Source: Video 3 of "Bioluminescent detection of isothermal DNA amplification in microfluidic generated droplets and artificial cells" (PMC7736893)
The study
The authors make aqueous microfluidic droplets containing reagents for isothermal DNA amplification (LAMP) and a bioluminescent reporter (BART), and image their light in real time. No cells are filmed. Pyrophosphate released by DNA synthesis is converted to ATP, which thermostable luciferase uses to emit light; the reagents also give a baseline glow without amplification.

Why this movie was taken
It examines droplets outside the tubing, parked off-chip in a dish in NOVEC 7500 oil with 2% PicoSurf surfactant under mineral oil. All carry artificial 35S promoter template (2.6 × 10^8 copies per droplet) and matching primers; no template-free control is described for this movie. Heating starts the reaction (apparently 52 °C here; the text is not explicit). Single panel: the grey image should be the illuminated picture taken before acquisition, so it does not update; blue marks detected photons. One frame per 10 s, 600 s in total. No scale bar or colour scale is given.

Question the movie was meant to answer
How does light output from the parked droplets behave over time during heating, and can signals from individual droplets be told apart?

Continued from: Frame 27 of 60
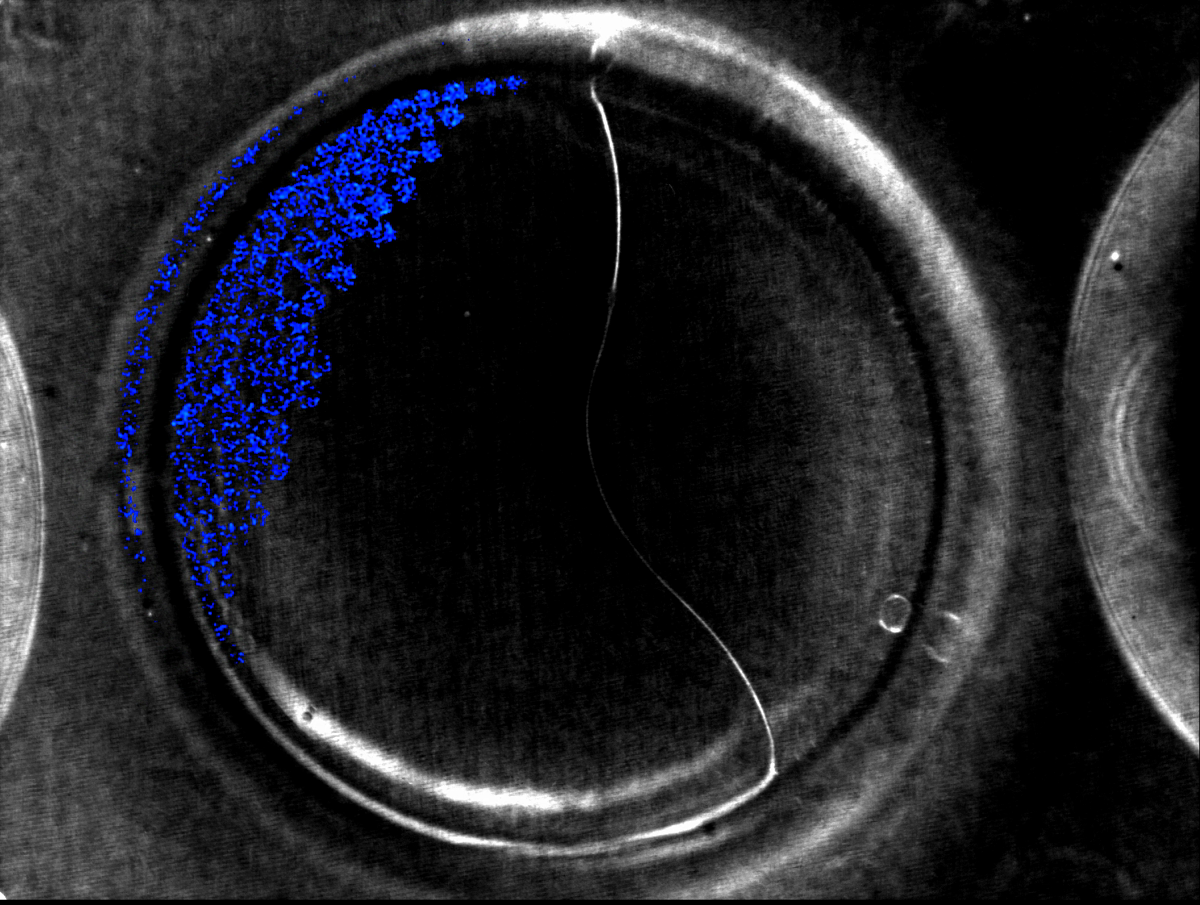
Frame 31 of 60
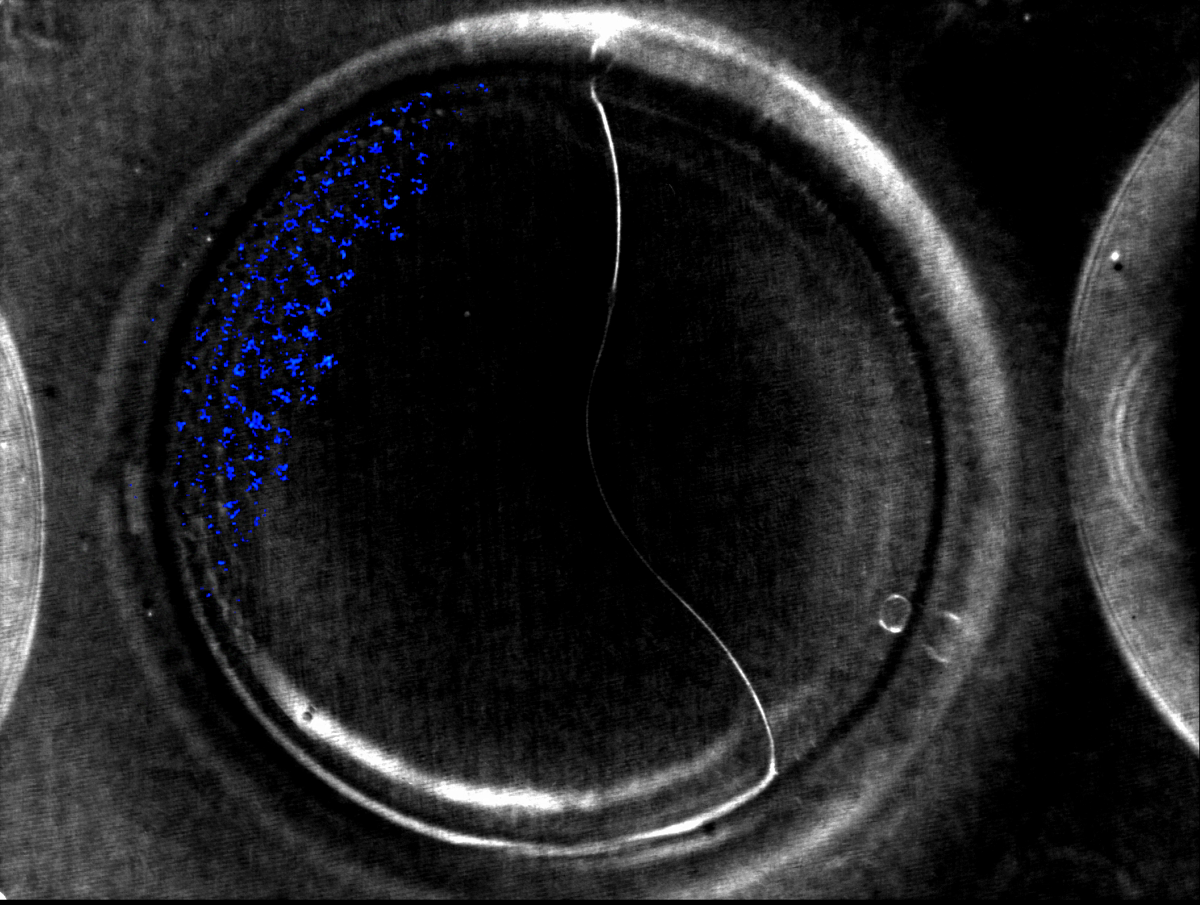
Luciferase output in the droplets has not settled at a floor: it falls again over these 40 s, little at first and then more obviously, until by about 300 s most droplets give only scattered photons. The upper droplets' denser clusters thin to specks too, so their slightly higher residual was not the start of a recovery. Pyrophosphate inhibition of luciferase, with ATP being used up, is probably still deepening; progressive heat weakening of the enzyme would fit equally well at this stage. Continued DNA synthesis would no longer be reported as light.

Droplets in the middle raft and along its inner edge again hold the most compact clusters, while the tips and wall-side rows are nearly dark. That restores the earlier spatial order and fits droplets at the tips and wall finishing sooner. With spillover almost gone, some of these clusters stand apart at roughly droplet spacing, but too few photons remain to follow most droplets individually.

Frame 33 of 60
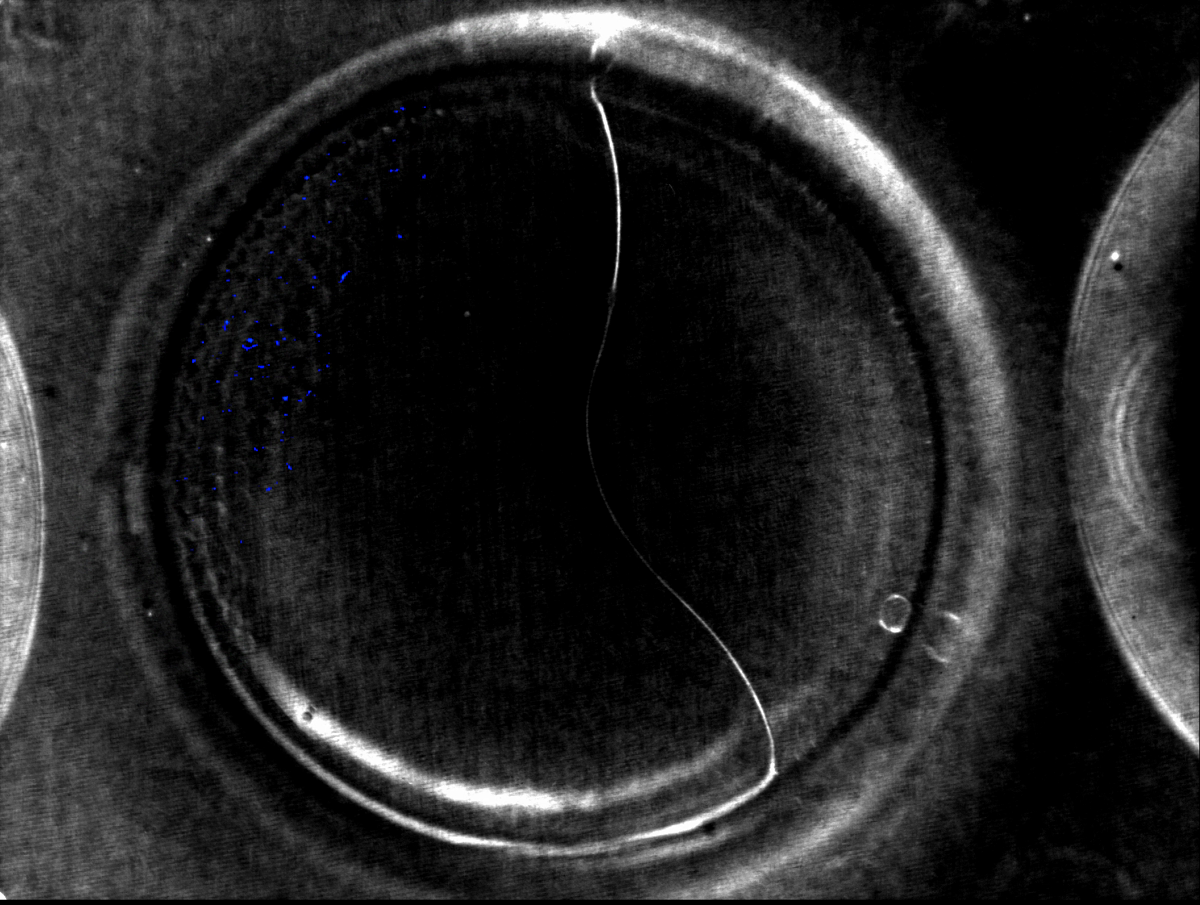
Luciferase output in the droplets falls below what the camera display shows across nearly the whole raft. Clusters thin sharply within each 10 s step and are reduced to about 80 isolated specks by about 320 s. An enzyme reaction that had been fading gradually is unlikely to have stopped this abruptly everywhere. More probably, many droplets with similar, slowly declining output crossed the display threshold together, so a weak residual activity could persist unseen. Near-darkness, well below the starting glow, is what free pyrophosphate leaves behind in a completed BART reaction (PMC2994769), and the study's template-loaded tubing droplets fade almost to nothing in the same way while its template-free ones do not. Heat weakening of luciferase may still contribute.

The last specks lie mostly in the middle raft, consistent with its later decline, but such sparse photons are weak evidence and no longer identify individual droplets. The packed droplet outlines now exposed come from the picture taken before acquisition, so they cannot show whether the droplets are still intact.

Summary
Each sealed droplet couples DNA synthesis to light: polymerase copying the 35S template releases pyrophosphate, sulfurylase makes ATP from it, and luciferase spends the ATP. Light therefore reports ATP supply and luciferase activity, not DNA accumulated.

The droplets began with a weak glow, probably the baseline that luciferase draws from dATP. All brightened together, steeply from about 20 to 70 s, and the raft as a whole crested at about 100 s. Output then fell, dropped below its starting level at about 240 s, broke into specks, and by 320 s almost nothing exceeded the display threshold. The last specks vanished at about 360 s, and no light returned up to 600 s. Tips and wall-side droplets dimmed first, middle and most inner-edge droplets last.

The likeliest account is that this pulse is the LAMP-BART flash itself. In tube reactions a positive sample flashes as pyrophosphate becomes ATP, then switches off below baseline when adenosine phosphosulfate is exhausted and free pyrophosphate inhibits luciferase (PMC2994769). The study's template-loaded tubing droplets show the same pulse, cresting at about 130 s; its template-free droplets keep a low, nearly level glow throughout. Warming may have helped the rise and heat inactivation the fall.

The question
Largely answered. Light from the parked droplets rises and falls as one raft-wide pulse (frames 1, 8, 11, 20, 27 and 33) and does not recur (frames 37–60). Individual droplets can be told apart while emission is strong, most clearly in frame 8 and still in frame 20, well enough to see the lower tip finish earlier than the middle. At the start, and from about frame 25, most cannot, because photons are few. Separation by eye is not fully independent measurement, since neighbouring glow overlaps. The assignment to amplification rests on the tubing controls, not on a control in this dish. The durations listed for those two movies do not match their files, so identifying them rests on their titles and behaviour.

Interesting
1. The flash crests within about two minutes, whereas tube reactions with 5.5 × 10^8 copies peaked near 12 minutes at 55 °C (PMC2994769). Template concentrated in a small droplet, or heating before the first frame, could explain this. Fairly confident it is amplification; unsure why it is so early. Run a template dilution series and a template-free set parked in the same dish with logged temperature, and add ATP or pyrophosphatase after the fall to separate luciferase inhibition from inactivation.

2. Droplets brightened within about 10 s of each other, but the lower tip fell to half its own maximum about 40 s before the middle raft. Pulse length, rather than start time, varies most with position. Warmer edges could exhaust adenosine phosphosulfate sooner. The difference is clear, its cause uncertain. Map temperature with a thermosensitive dye, or rotate the dish relative to the heater.

3. The raft's inner edge creeps roughly half a droplet width away from the wall, mostly between frames 16 and 27, while two droplet-sized sites were dark during bright emission. Thermal flow in the oil could move droplets; the dark sites may be vacancies or inactive droplets. Movement is fairly certain, the rest speculative. Record simultaneous bright-field images with an inert dye in every droplet.

